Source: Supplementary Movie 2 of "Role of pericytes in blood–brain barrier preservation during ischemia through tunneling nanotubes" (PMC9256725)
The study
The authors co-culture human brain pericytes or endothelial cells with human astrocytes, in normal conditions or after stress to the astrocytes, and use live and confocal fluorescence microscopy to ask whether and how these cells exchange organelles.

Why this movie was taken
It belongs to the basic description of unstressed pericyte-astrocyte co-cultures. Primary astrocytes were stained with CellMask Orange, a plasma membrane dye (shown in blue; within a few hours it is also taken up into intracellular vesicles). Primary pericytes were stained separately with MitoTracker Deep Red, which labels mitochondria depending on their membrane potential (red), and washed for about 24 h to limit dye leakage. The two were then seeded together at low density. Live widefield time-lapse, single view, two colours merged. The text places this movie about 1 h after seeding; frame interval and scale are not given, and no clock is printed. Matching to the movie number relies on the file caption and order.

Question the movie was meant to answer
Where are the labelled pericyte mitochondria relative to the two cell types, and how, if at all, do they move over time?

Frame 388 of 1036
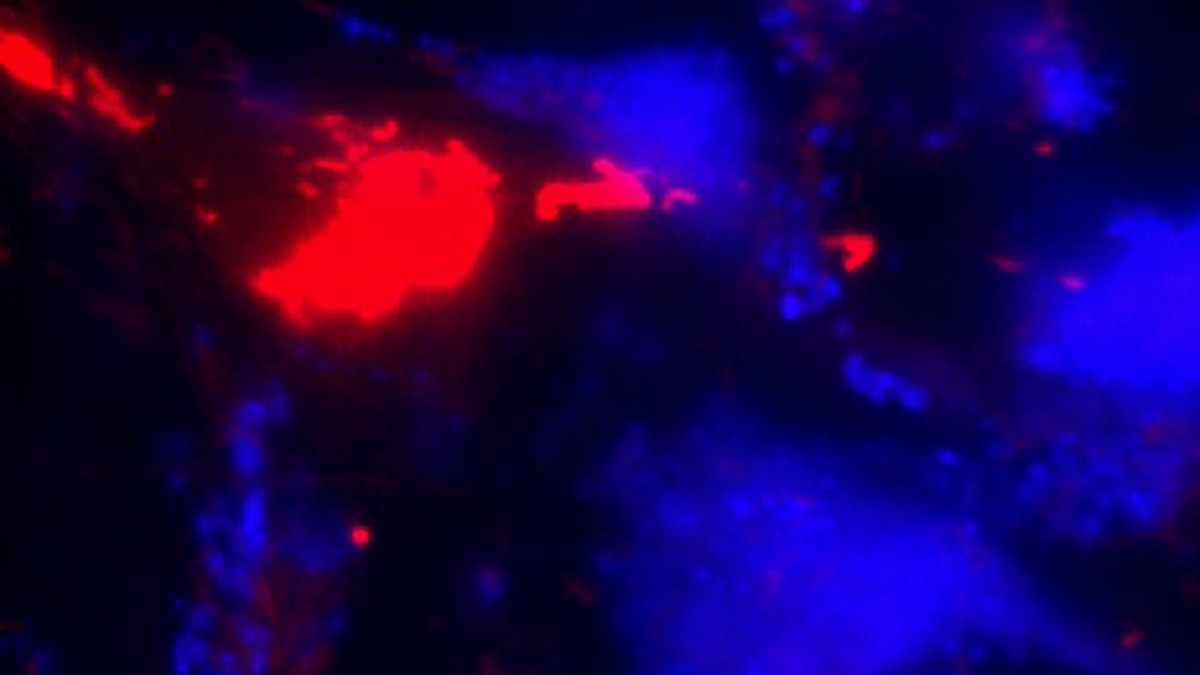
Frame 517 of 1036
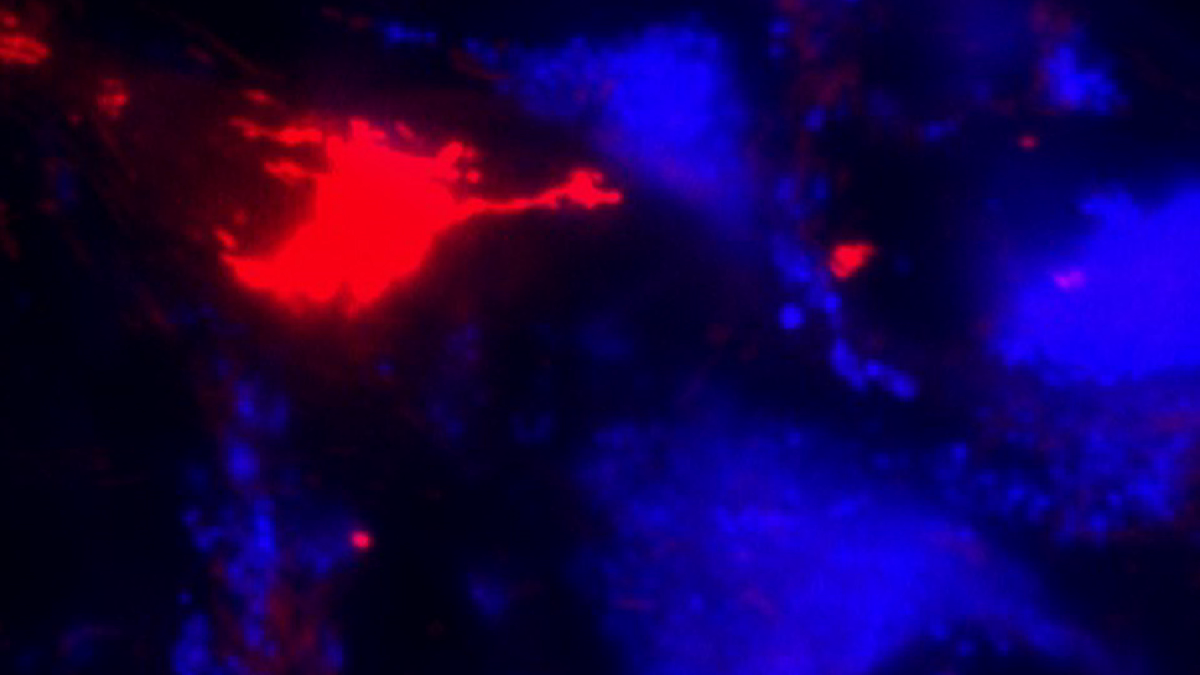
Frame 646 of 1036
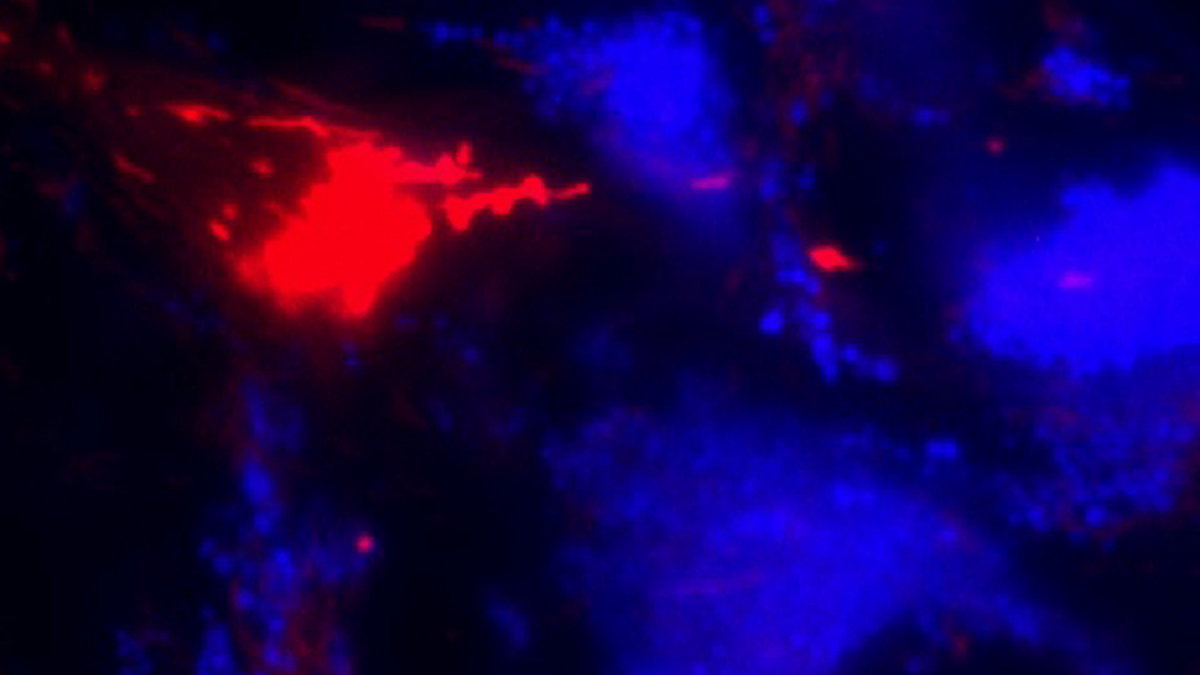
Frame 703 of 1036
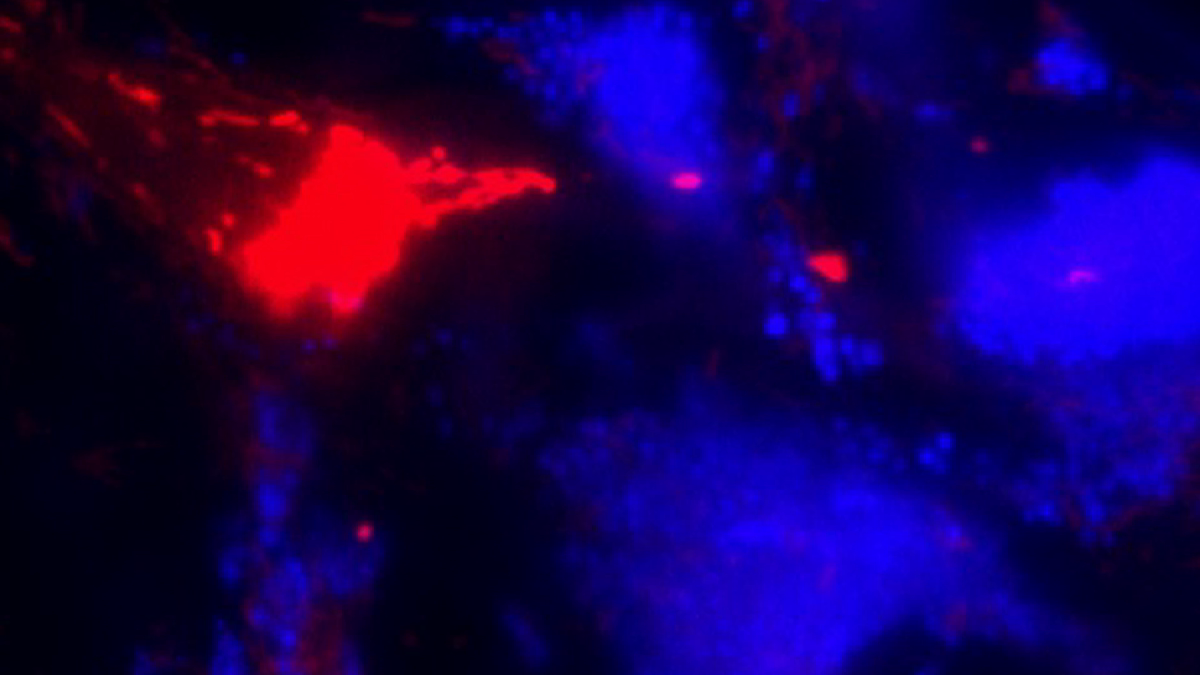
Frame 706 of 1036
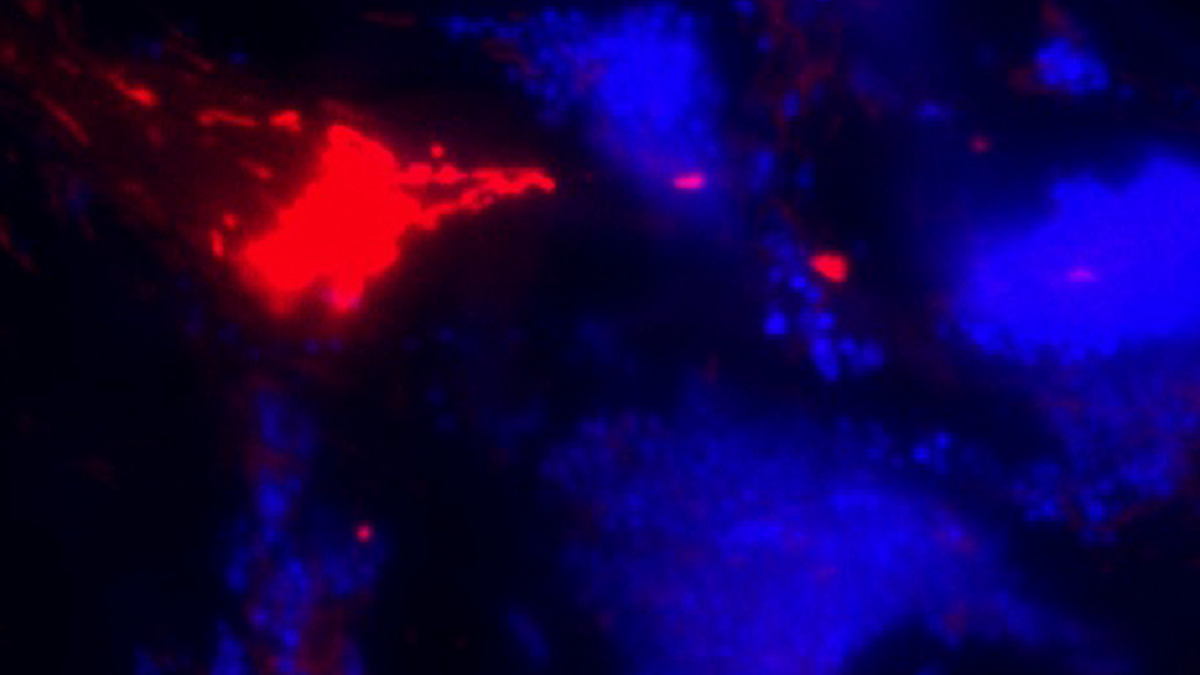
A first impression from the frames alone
Pericyte leaves a mitochondrial clump behind among astrocyte vesicles while its cell body withdraws. Seen: the outer chain loses its link to the inner track near 275, folds into a compact clump by about 354, and is never rejoined. The perinuclear reserve and inner track retreat, while the clump drifts much less, keeps a strong MitoTracker signal, and unfolds into a long rod by 994. Established: MitoTracker Deep Red loading depends on membrane potential but the dye is then largely retained, so brightness does not prove the clump is still energised. Inference: the clump may sit in a trailing process, or in a pinched-off fragment similar to a migrasome or mitocytosis product. Unfolding after hundreds of frames suggests it is still pulled by cytoskeleton, which favours a living process over inert debris.

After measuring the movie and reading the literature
Withdrawing pericyte leaves mitochondria stranded near astrocytes
As one human blood-vessel support cell pulls back from neighbouring astrocytes, the outermost clump of its mitochondria separates from the rest and stays among the astrocytes to the end of the movie, still changing shape; whether it has left the cell or sits in an unseen thin process was not tested.

What was not tested comes first: the pericyte membrane is unlabelled and the images are widefield, so neither continuity of the process nor the cell that encloses the clump can be decided.

The reader's observation is right for this one cell. Around frames 231-261 a bright mitochondrial thread joins the outer group to the inner track. By 271-275 it has opened, and averages that clearly show the earlier thread find no bright one later. The outer group folds from about 62 to 41 and then 34 pixels long. The cell's main mitochondrial mass withdraws 198 pixels and the inner tip 240, while the clump shifts 54; the gap triples. These figures hold without drift correction. From about 971 the clump grows a tail and becomes a rod; a brightness step at 985 makes this look more sudden than it is. Signal is kept only roughly: one measure is flat, another falls 22% before that step.

Two more mitochondria stay apart from the track, one over the far astrocyte and one at the edge of the near one. Late in the movie a faint object moves outward along a faint strand towards the clump. That suggests a thin process, but averages between 401 and 761 show none, and the object could belong to another cell.

Of five other movies, one gives a clear case. In movie 5 a pericyte's rear edge moves away from a mitochondrial blob about 2.6 micrometres wide, which lies on visible membrane remnants without astrocyte dye; it dims, partly while leaving the field. So 2 of 5 pericyte movies, one cell each, show mitochondria left behind. Movies 1 and 3 are ambiguous; movies 4 and 8 show none.

I favour a still-attached thin process (about 45%), over a severed fragment (28%) and transfer into an astrocyte (20%). The clump parts from the astrocyte vesicles in x but shares their y motion, which weakens my case against transfer. Late reshaping shows that something can still deform the clump; it does not prove a living process.

The paper pictures the clump: Figure 1A2's 20-minute panel arrows it, and the series is read as nanotube transfer. Stranding, retreat and unfolding are not discussed in the passages read. Mitochondria left on retraction fibres are known (nearest paper opened), as is uptake of isolated mitochondria-bearing migrasomes. What remains new is the pericyte-astrocyte setting and the late rod, so this is a new case of a known kind, useful mainly as a caution that withdrawal can leave donor mitochondria beside astrocytes without proving transfer.

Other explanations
1. Severed pericyte fragment on retraction fibres, migrasome- or mitocytosis-like (about 0.28). For: no strand in the 401-761 averages; movie 5 shows such a blob on membrane remnants. Against: the clump elongates late and holds most of its signal; no tetraspanin label.
2. Transfer into an astrocyte, the authors' reading (about 0.2). For: it lies beside astrocyte vesicles and shares their y motion; another mitochondrion lies over the far astrocyte. Against: it parts from the vesicles in x and sits in a dark gap beside them. Widefield, so not excluded.
3. Focus, drift or display artefact for the separation (about 0.03). Against: break and folding precede the steps at 705, 821, 863 and 985; x figures hold uncorrected. Remaining 0.04: other.
4. For the late elongation only, arrival of a second mitochondrion (about 0.25). For: the faint object nears the clump just before; thresholded area rises from about 690 to 985 px. Against: the tail grows on the far side, the object is much dimmer, and the rise overlaps the step at 985.

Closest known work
Nearest opened: PMC9786993 (review, passages): migrasomes form on retraction fibres behind migrating cells, carry damaged mitochondria and can be engulfed. Same: mitochondria left as a cell withdraws. Differs, and left as new: pericytes beside astrocytes, and a clump that later lengthens into a rod. No migrasome marker here.
PMC9256725 (source, read in part, Fig. 1 opened): same clump pictured, read as TNT transfer.
PMC12226421 (opened, passages): endothelial migrasomes with mitochondria are taken up after isolation; no live stranding.
PMC11394577 (opened, passages): pericyte nanotubes carry mitochondria to endothelial cells; breakage not described in passages read.
PMC13578765, PMC8349290, PMC10598779: abstract openings only; bridge transfer in other cells.

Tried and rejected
Stage drift as cause of the retreat: rejected, net x shift of the speck is 0. Duplicate frames: none exact, though some near-still. Rod made only by the step at 985: rejected, tail at 971-981. Bright link hidden by display: not found in averages that show the earlier link; thin membrane not excluded. Clump carried by the vesicles: rejected in x, not in y. My first statement that the clump does not move with the vesicles was too strong and is narrowed. Stress and CytoD movies not opened.

